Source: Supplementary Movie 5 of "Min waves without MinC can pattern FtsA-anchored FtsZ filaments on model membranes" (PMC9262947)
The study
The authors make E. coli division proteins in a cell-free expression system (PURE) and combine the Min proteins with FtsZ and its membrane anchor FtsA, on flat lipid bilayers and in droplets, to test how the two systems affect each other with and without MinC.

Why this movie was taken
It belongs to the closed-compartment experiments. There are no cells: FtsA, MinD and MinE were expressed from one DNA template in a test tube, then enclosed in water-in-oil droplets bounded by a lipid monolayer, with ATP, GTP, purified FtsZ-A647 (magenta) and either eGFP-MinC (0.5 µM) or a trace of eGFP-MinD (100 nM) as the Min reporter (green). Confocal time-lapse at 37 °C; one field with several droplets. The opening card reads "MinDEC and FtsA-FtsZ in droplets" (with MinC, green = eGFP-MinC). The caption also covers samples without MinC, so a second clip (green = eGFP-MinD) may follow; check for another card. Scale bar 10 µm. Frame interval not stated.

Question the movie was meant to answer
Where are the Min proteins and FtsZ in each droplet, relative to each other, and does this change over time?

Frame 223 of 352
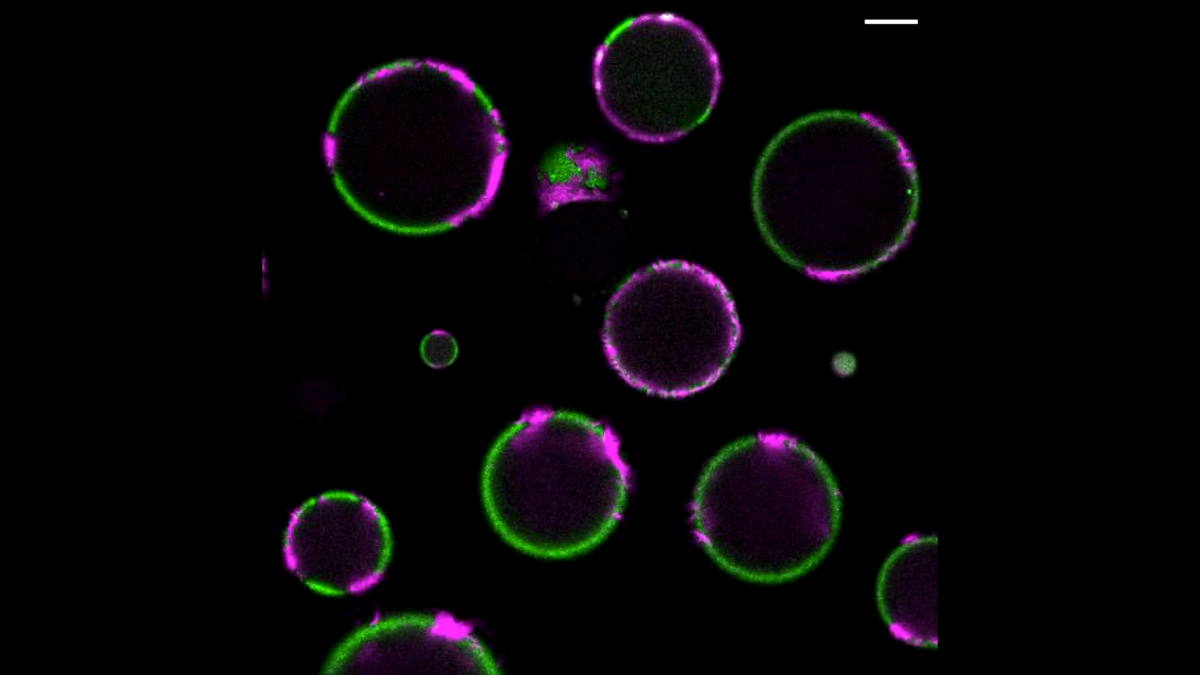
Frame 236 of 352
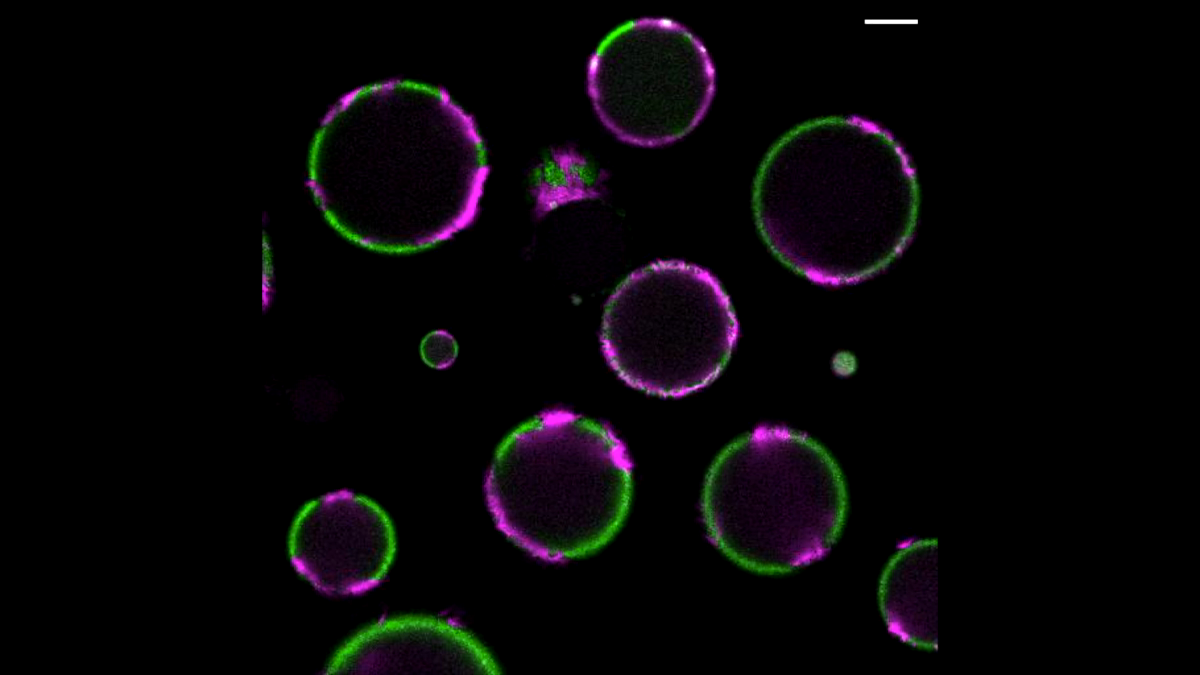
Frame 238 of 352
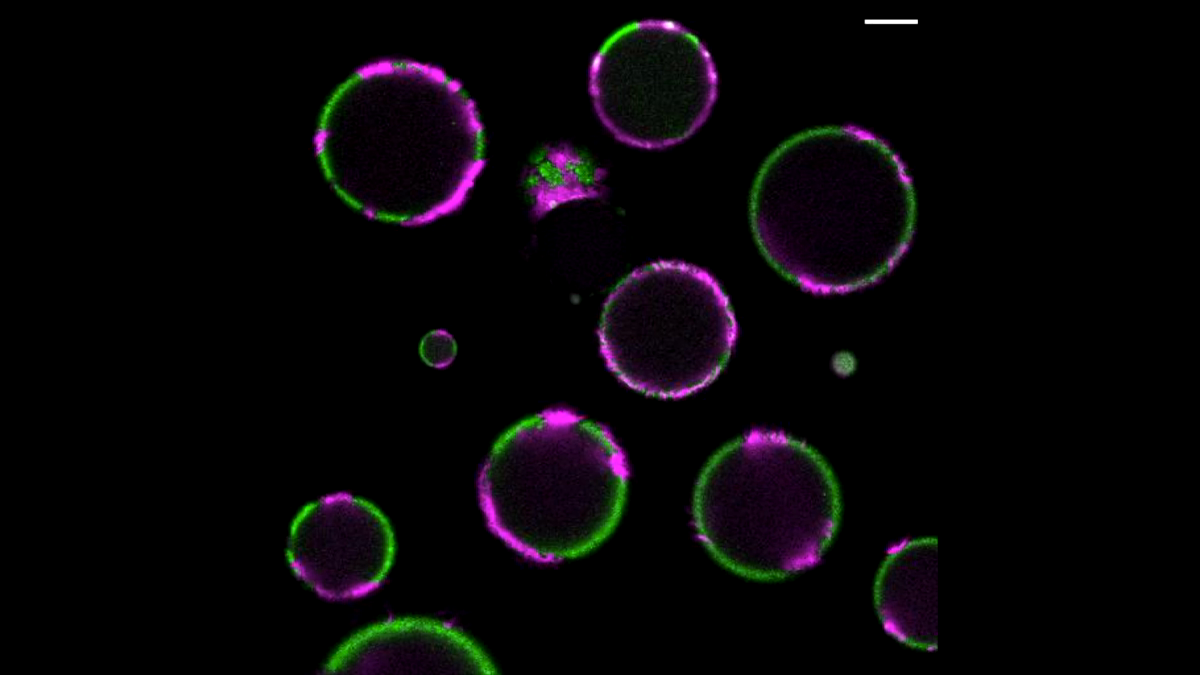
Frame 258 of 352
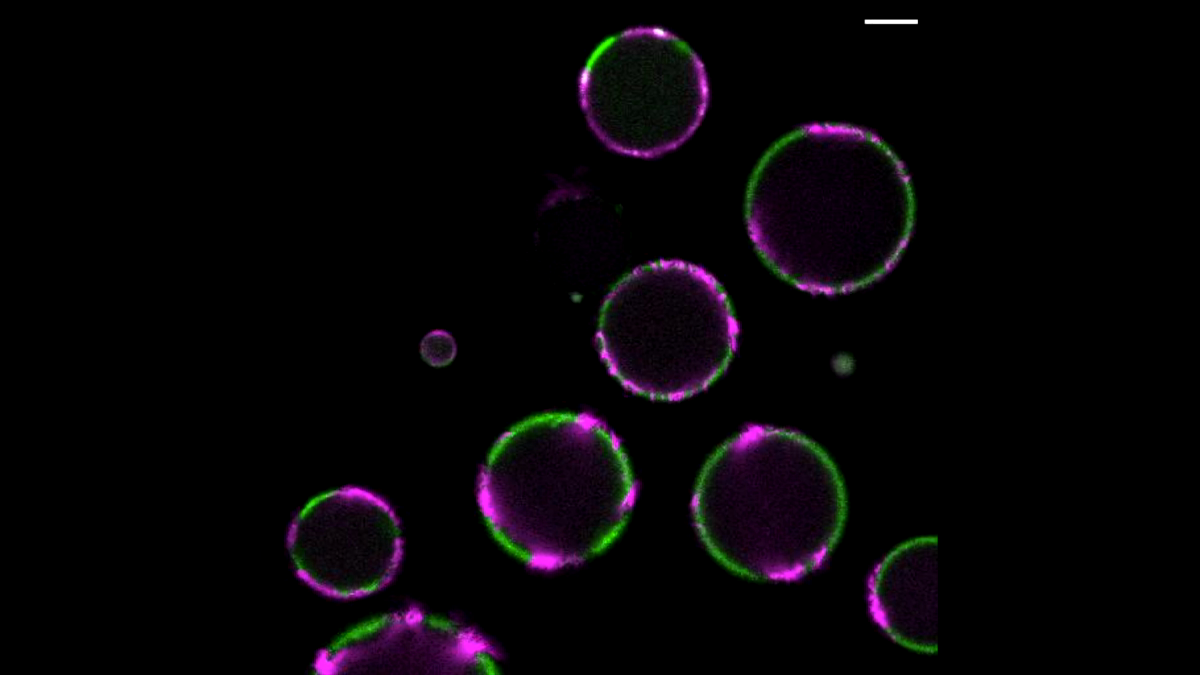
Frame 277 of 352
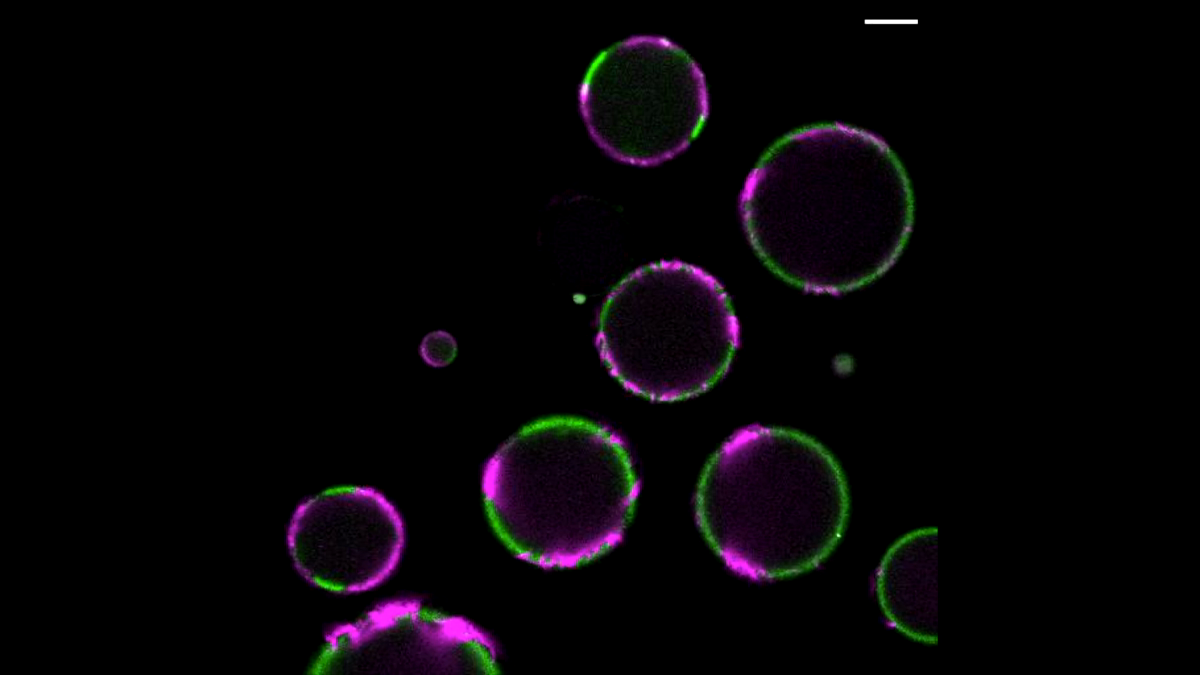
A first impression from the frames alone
Two long-lived foci bright for both MinD and FtsZ bracket the upper-left MinD arc and outlast it. Seen: compact spots bright in both channels sit on the left flank and near the apex, at nearly fixed angles, from 223 to 352. The long-lived upper-left MinD arc lies between them. The arc shrinks after 301 and is almost gone by 352, yet the spots remain. Elsewhere in the sample the two proteins mostly exclude each other. Inference: these may be co-assemblies or aggregates of FtsA, FtsZ and MinD, or lipid defects, that pin a domain's borders and explain why this arc was unusually stable. The notes do not describe them.

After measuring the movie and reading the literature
Two lasting spots hold both MinD and FtsZ
In one of seven droplets without MinC, two small spots on the membrane stay bright for both MinD and FtsZ, proteins that otherwise avoid each other there, and one spot sits at an edge of a long-lived MinD patch; what the spots are made of, and whether they hold the patch in place, was not tested.

What the spots are made of was not tested: there is no lipid or FtsA label and no bleaching. The claim that they pin a MinD domain rests on one border in one droplet, with a partly circular measure.

MinD and FtsZ normally occupy different parts of the droplet membrane, with or without MinC. In one of seven measured MinC-free droplets, two small places stay bright for both through all 61 distinct images. Their green is real: equally bright FtsZ in the six sibling droplets carries green of about 50, against about 205 here. With a strict test for separate peaks, the apex spot is scored in 52 of 61 images but the left spot in only 17, because its green earlier merges with the neighbouring arc or is weak.

The first reader's geometry is half right. The arc's lower edge stays about 7° from the left spot while both move some 30°. Its upper end retracts towards that spot. The apex spot lies 31-103° from the arc and moves independently. Measured from green alone, the locking is looser. The arc disappears while both spots remain, so they did not suffice to keep it.

My best guess is an irregular interface carrying trapped protein or extra membrane. The droplet is unusual as a whole: weaker puncta share both labels, with a fine-scale correlation of +0.69 against -0.24 to +0.09 in its six siblings. Doubled membranes at droplet contacts look similar. Apex green does not follow MinD beside it. Against an inert lump, apex FtsZ and green both dipped around the passage of a MinD patch and recovered. FtsZ is not thicker or displaced there, but apex green is offset outward. The spots also differ from MinD puncta on flat bilayers, which follow the Min wave.

A specific MinD-FtsZ assembly is unlikely, since MinD alone recruits no FtsZ, but a complex through FtsA is untested. At the same strict threshold there are no such spots in the six sibling droplets, and none in five distinct droplets of Movies 6 and 7; the two clip 1 droplets scored have them at contacts. A looser threshold finds short or faint tracks in some.

The paper's droplet text and figures do not discuss such spots. The nearest results opened are the source itself, static FtsZ under Min waves and aggregates with static MinD in droplets. What is left is a small, probably ordinary exception to mutual exclusion.

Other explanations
1. Border pinning by the left spot (about 0.25, whatever its composition). For: edge and spot move together, r=0.98. Against: n = 1 border of 1 droplet; apex spot 0 of 1; partly circular measure; looser with green alone; the arc vanished while the spot stayed. Joint motion could also be sectioning shift or rotation. A survey of spot-to-border distances is circular and not used.
2. Specific FtsA-FtsZ-MinD co-assembly (about 0.1). For: both labels persist together, and FtsZ partly exchanges. Against: Fig. S4e shows no FtsZ recruitment by MinD, text says the same with MinDE without FtsA; 0 of 6 sibling droplets. Those controls lacked FtsA, so a complex through FtsA is untested.
3. Overlap of two blurred domains at a border (about 0.1). May explain much of the left spot before frame 313; cannot explain the apex, inside an FtsZ region for most of the clip.
4. Bleed-through or video chroma blur (<0.05). Rejected.
5. MinD puncta as on flat bilayers. In Movie 3, 140 puncta have green excess 68 in the Min phase and 12 in the FtsZ phase, FtsZ excess 17 and -2: they follow the wave, unlike the apex spot.

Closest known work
PMC9262947 (source, opened): nearest. Same sample; antiphase domains; also FtsA*-FtsZ filaments that remain under Min waves. Differs: no lasting MinD+FtsZ spots, and controls against MinD-FtsZ complexes.
PMC6158289 (opened, passages): static FtsZ-YFP-MTS networks are not transported by MinDE. Same: immobile FtsZ under Min waves. Differs: flat bilayer, no MinD held in static spots, no pinned domain edge in the passages read.
PMC7842281 (opened, passages): droplet protocol; notes protein aggregates with high pixel intensity and non-moving, inhomogeneous MinD on the membrane. Same: aggregates and static MinD in droplets. Differs: no FtsZ.
PMC6823393 (opened, passages): cell-free Min plus FtsA-FtsZ; no match for aggregate, cluster or colocalisation.
PMC6117030 (abstract opening only): geometry and Min patterns.
Left as new: only that two compact spots carrying both labels lasted through the clip in one droplet, one of them at a MinD border.

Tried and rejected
Bleed-through and compression: rejected. First kymographs of other Movie 5 droplets used wrong coordinates (a check and the Movie 5 part of); discarded and redone. Spot-to-border survey: circular, replaced by the strict test. Both spots bracketing the arc: rejected for the apex. Wholly inert debris: not supported. Same as flat-bilayer puncta: not supported. My first report said the spots neither bulge nor thicken; this holds for FtsZ, but apex green is offset outward against its flanks. It also suspected compression in the +0.69 correlation; the other droplets now argue against that. Searches 21-24, 32, 33, 38 returned no report of lasting MinD-FtsZ spots pinning domains, but only titles and openings were searched. The 'top left' and 'right' droplets give 13 and 29 images, so long tracks there could be missed.

